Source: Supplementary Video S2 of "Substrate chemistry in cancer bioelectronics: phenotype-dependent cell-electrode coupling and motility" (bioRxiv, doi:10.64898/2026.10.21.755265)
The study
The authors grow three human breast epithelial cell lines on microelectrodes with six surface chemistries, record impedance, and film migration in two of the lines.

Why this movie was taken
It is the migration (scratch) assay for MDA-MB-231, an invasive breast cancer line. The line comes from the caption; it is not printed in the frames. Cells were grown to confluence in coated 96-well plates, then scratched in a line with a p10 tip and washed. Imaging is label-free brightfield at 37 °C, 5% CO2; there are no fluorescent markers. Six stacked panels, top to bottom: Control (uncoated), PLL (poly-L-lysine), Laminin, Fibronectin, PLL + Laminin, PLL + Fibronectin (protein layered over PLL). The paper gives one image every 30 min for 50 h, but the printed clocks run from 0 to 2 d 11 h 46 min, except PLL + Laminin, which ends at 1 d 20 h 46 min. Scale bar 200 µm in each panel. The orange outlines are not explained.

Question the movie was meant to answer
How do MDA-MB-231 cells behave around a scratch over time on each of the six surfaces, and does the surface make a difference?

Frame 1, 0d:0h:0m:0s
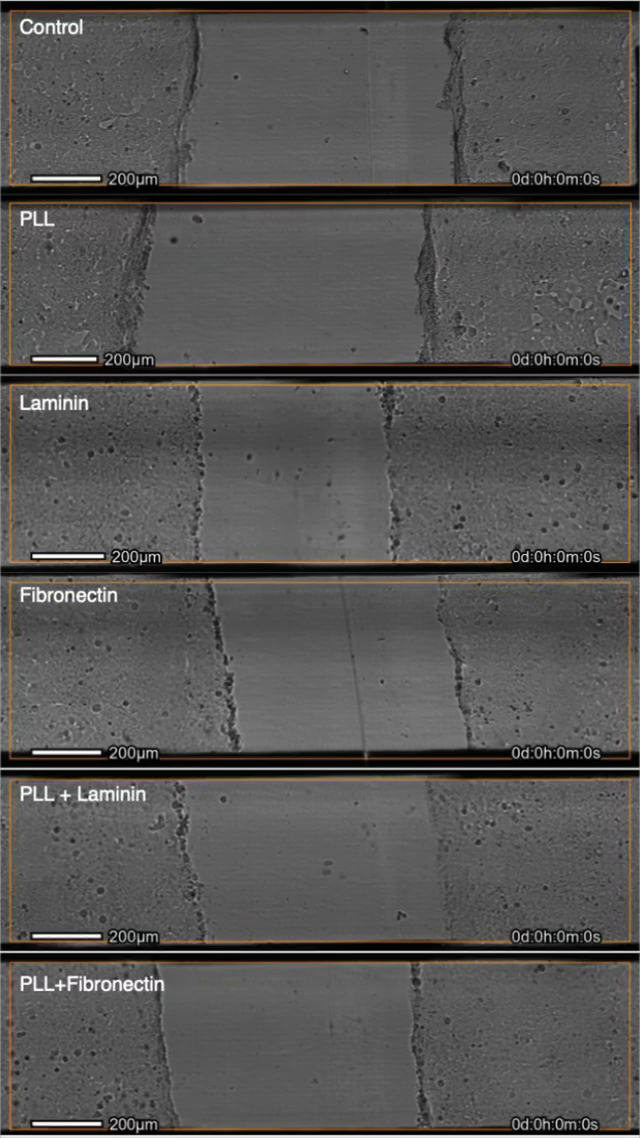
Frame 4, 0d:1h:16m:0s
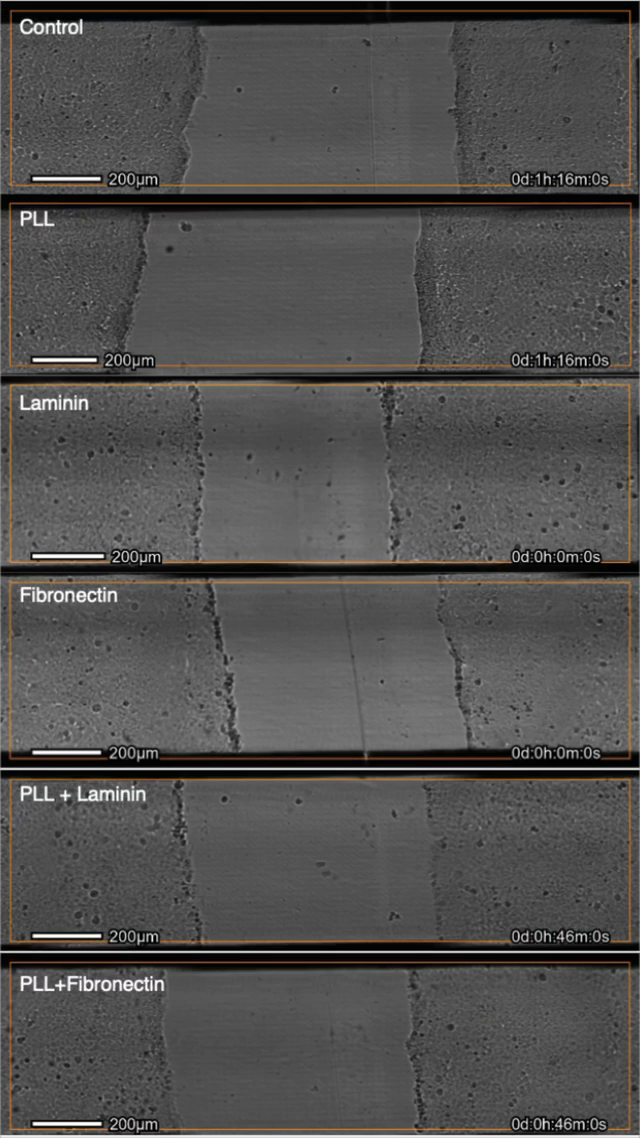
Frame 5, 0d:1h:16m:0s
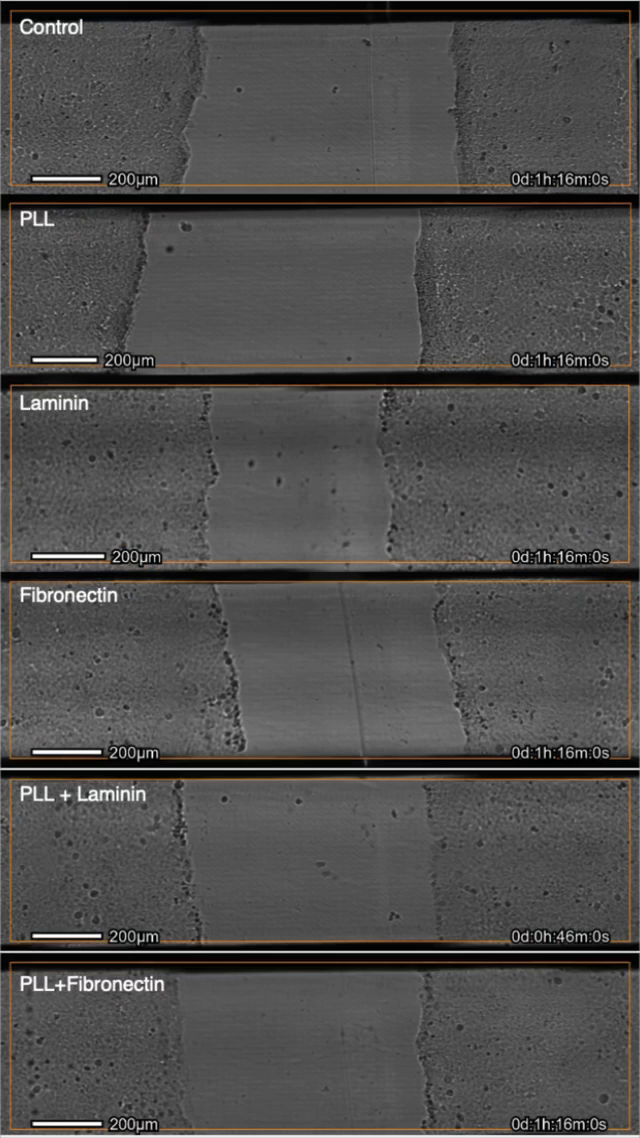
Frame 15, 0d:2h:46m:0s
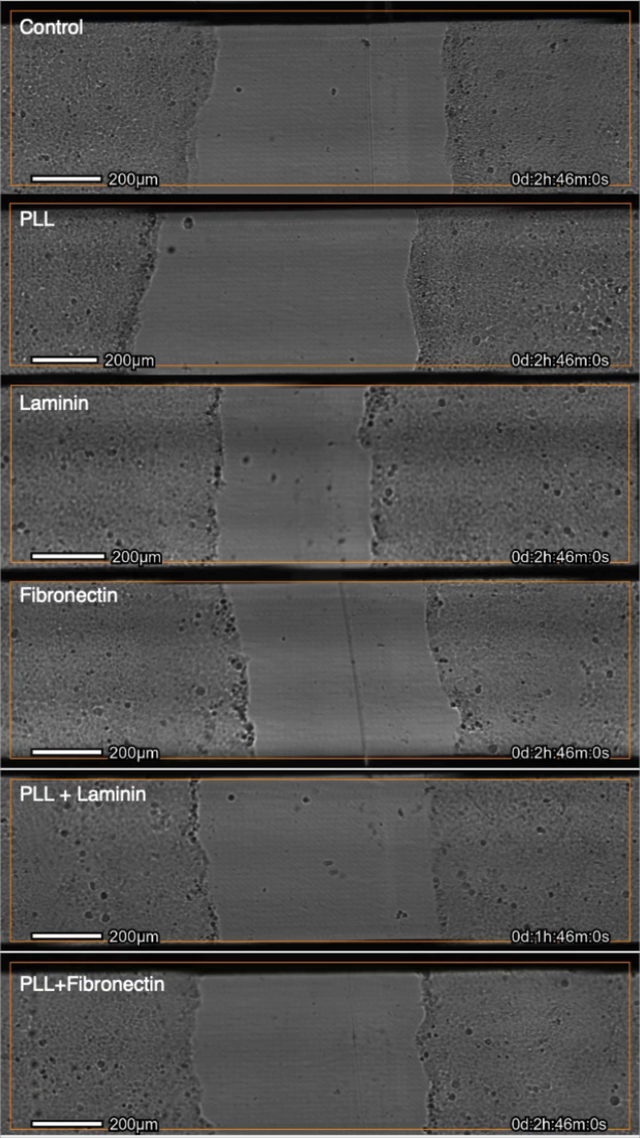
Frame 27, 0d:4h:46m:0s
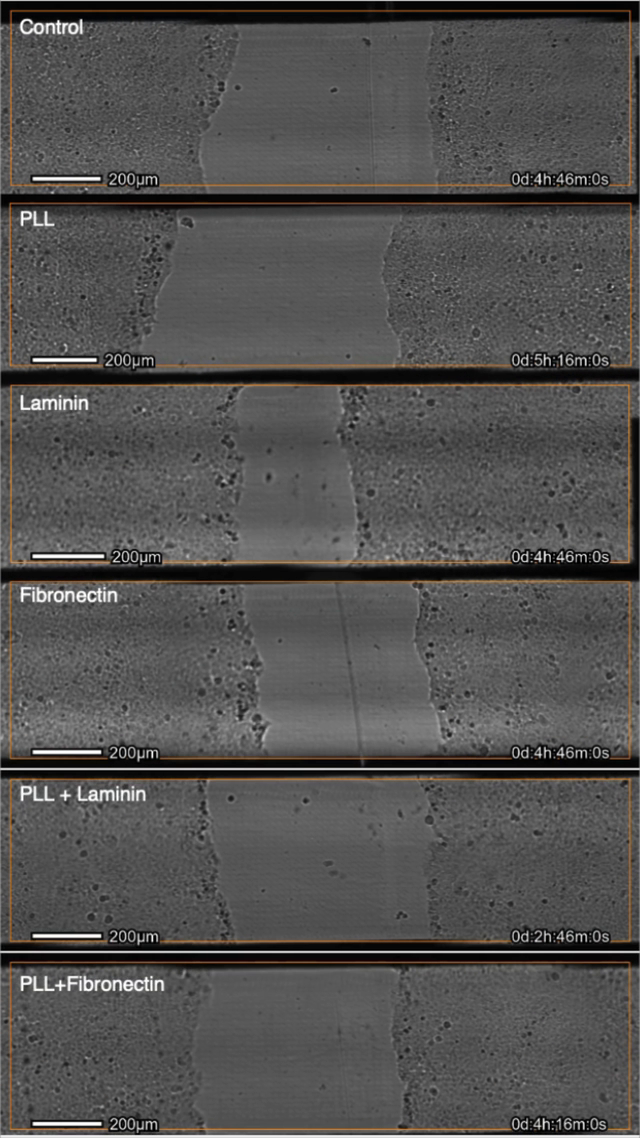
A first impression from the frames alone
The fast PLL + Laminin closure is mostly one-sided: the beaded margin advances about twice as far as the smooth one. Seen in the frames: between frames 1 and 79 (own clock 0 to about 7 h 46 min), the left margin, lined with rounded dark cells, gains very roughly 200-270 µm on the fixed debris. The right margin, smooth with few rounded cells, gains roughly 110-120 µm. The imbalance continues to about frame 118. Using debris as the reference removes field drift. The notes averaged the two margins and so missed this. Two margins of one well share coating, medium and age, so a twofold difference is as large as any difference between surfaces. Inference: tip-direction damage to the coating, different starting density, or signals from injured cells could set the speed. This weakens crediting laminin for the fast closure.

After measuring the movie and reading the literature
One wound edge outruns its twin
In the movie's single scratched PLL + Laminin well, the left edge of invasive breast cancer cells moved about 1.5 times as far as the right edge, and the left also led in the other three protein-coated wells but not in the two wells without protein, with one well each and no cause tested.

No replicate well, scratch direction or coating map is available, so this report can say what the margins did and not why.

A scratch leaves two margins in one well, with the same nominal coating, medium and age. The first reader saw the left margin of PLL + Laminin, lined with dark rounded cells, doing twice the work of the right.

The asymmetry is there in that one well, but smaller. The field drifts about 55 µm around 7-8 h and comes back, in other panels at the same printed time too, so the stage moved. The panel also behaves as two strips with separate shifts. With both corrected, at 7 h 46 the left margin had advanced 202-237 µm and the right 133-165, about 1.5-fold. The margins ran level until about 2.8 h; only from then to 5.8 h was the left twice as fast. Of nine settings starting at 0 h, eight kept the sign, two of them barely (1.1), and one reversed it through a failed segmentation. Starting at 1 h 46, six of six agree.

It is not peculiar to PLL + Laminin. Between 1 h 46 and 9 h 16, left/right was 162/152 µm on Control, 148/153 on PLL, 217/144 on Laminin, 166/101 on Fibronectin, 236/154 on PLL + Laminin and 220/134 on PLL + Fibronectin. So the left leads in four of four protein-coated wells and in neither of two others, one well each. There are exceptions: PLL + Fibronectin is right-led from 2 h 46 to 6 h 46, and one Laminin strip is level at one step. Within this movie, the difference between margins is about as large as that between surfaces.

The injury explanation does poorly. The extra dark blobs build up after the left pulls ahead, PLL is more beaded on the left yet level, and early beading does not predict the lead over six panels. A density proxy does not either, though it is no cell count. In the MCF10A movie the signs are mixed, with Laminin reversed, and the measurement is weak.

The paper measures total cell-free area over three wells and does not separate margins. It ranks PLL + Laminin among the three slowest surfaces, so there is no claim of fast closure to weaken. Whether the averages cancel sidedness cannot be told here.

The nearest opened paper finds equal MDA-MB-231 margins without a gradient and unequal ones under an imposed pH/oxygen gradient (PMC7177698). What is new is only an unequal pair without an imposed gradient. Next step: score each margin in all three wells per surface with scratch direction recorded, and stain the coating after scratching.

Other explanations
1. Protein-dependent sidedness (tip or liquid handling leaves more ligand on one side, or a gradient). About 20%. For: 4 of 4 protein panels against 0 of 2 without, same side (exact one-sided p = 1/15, my arithmetic, post hoc). Against: one well each; S1 Laminin reversed; PLL+F right-led in one early interval.
2. Signals from injured or rounded cells at the beaded margin set the speed. About 7%. For: the PLL+L left margin is visibly beaded at 0 h and faster. Against: equal advance for the first 2.8 h; blob excess grows only as the left moves ahead; PLL is a counterexample; no correlation over 6 panels.
3. Starting density. About 8%. The texture proxy is 17.9 against 18.9 per 1000 px in PLL+L and does not correlate with the lead, but it does not count cells, so density is not excluded.
4. Measurement artefact as the whole effect. About 5%. For: one of nine settings reversed the sign and two cut the ratio to 1.1, from the 0 h baseline. Against: drift and seam corrected; 6 of 6 settings agree from later baselines; Control and PLL come out equal in the same pipeline.

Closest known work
Nearest: PMC7177698 (opened, passages), MDA-MB-231 wound assay with left and right boundaries scored separately. Equal without an imposed gradient (368 against 358 µm path length), unequal number and direction of cells entering under a pH/O2 gradient. Same: line, left/right scoring, asymmetry possible. Differs: imposed gradient, single-cell tracks. Left as new here: unequal margins without any imposed gradient, on coated surfaces, one well each.
PMC6718675 (opened, passages): scratching grooves the plate, and pipette scratches vary within and between operators; the passages I read do not treat left against right.
PMC10514857 (opened, passages): scratch-assay variability; nothing on unequal margins in the passages returned.
PMC7954790 (abstract opening only): epithelial gap closure on fibronectin gradients; bears on rival 1.
PMC3167843 (abstract opening only): separates free space from cell damage; bears on rival 2.

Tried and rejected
- One rigid debris shift for the panel: upper and lower strips move differently.
- Drift referenced to the first image in Control and PLL: correlation about 0.2; replaced by 1 h 46 as reference (0.55-0.93 in the matched-clock runs).
- Wrong PLL+L clock: its drift peak matches the other panels at the same printed time; the panel plays slower.
- Beading or density as predictor: no correlation, n = 6.
- S1 as a clean test: segmentation and drift too weak.
- Ratio of two for the whole PLL+L span: reached only from about 2.8 to 5.8 h.

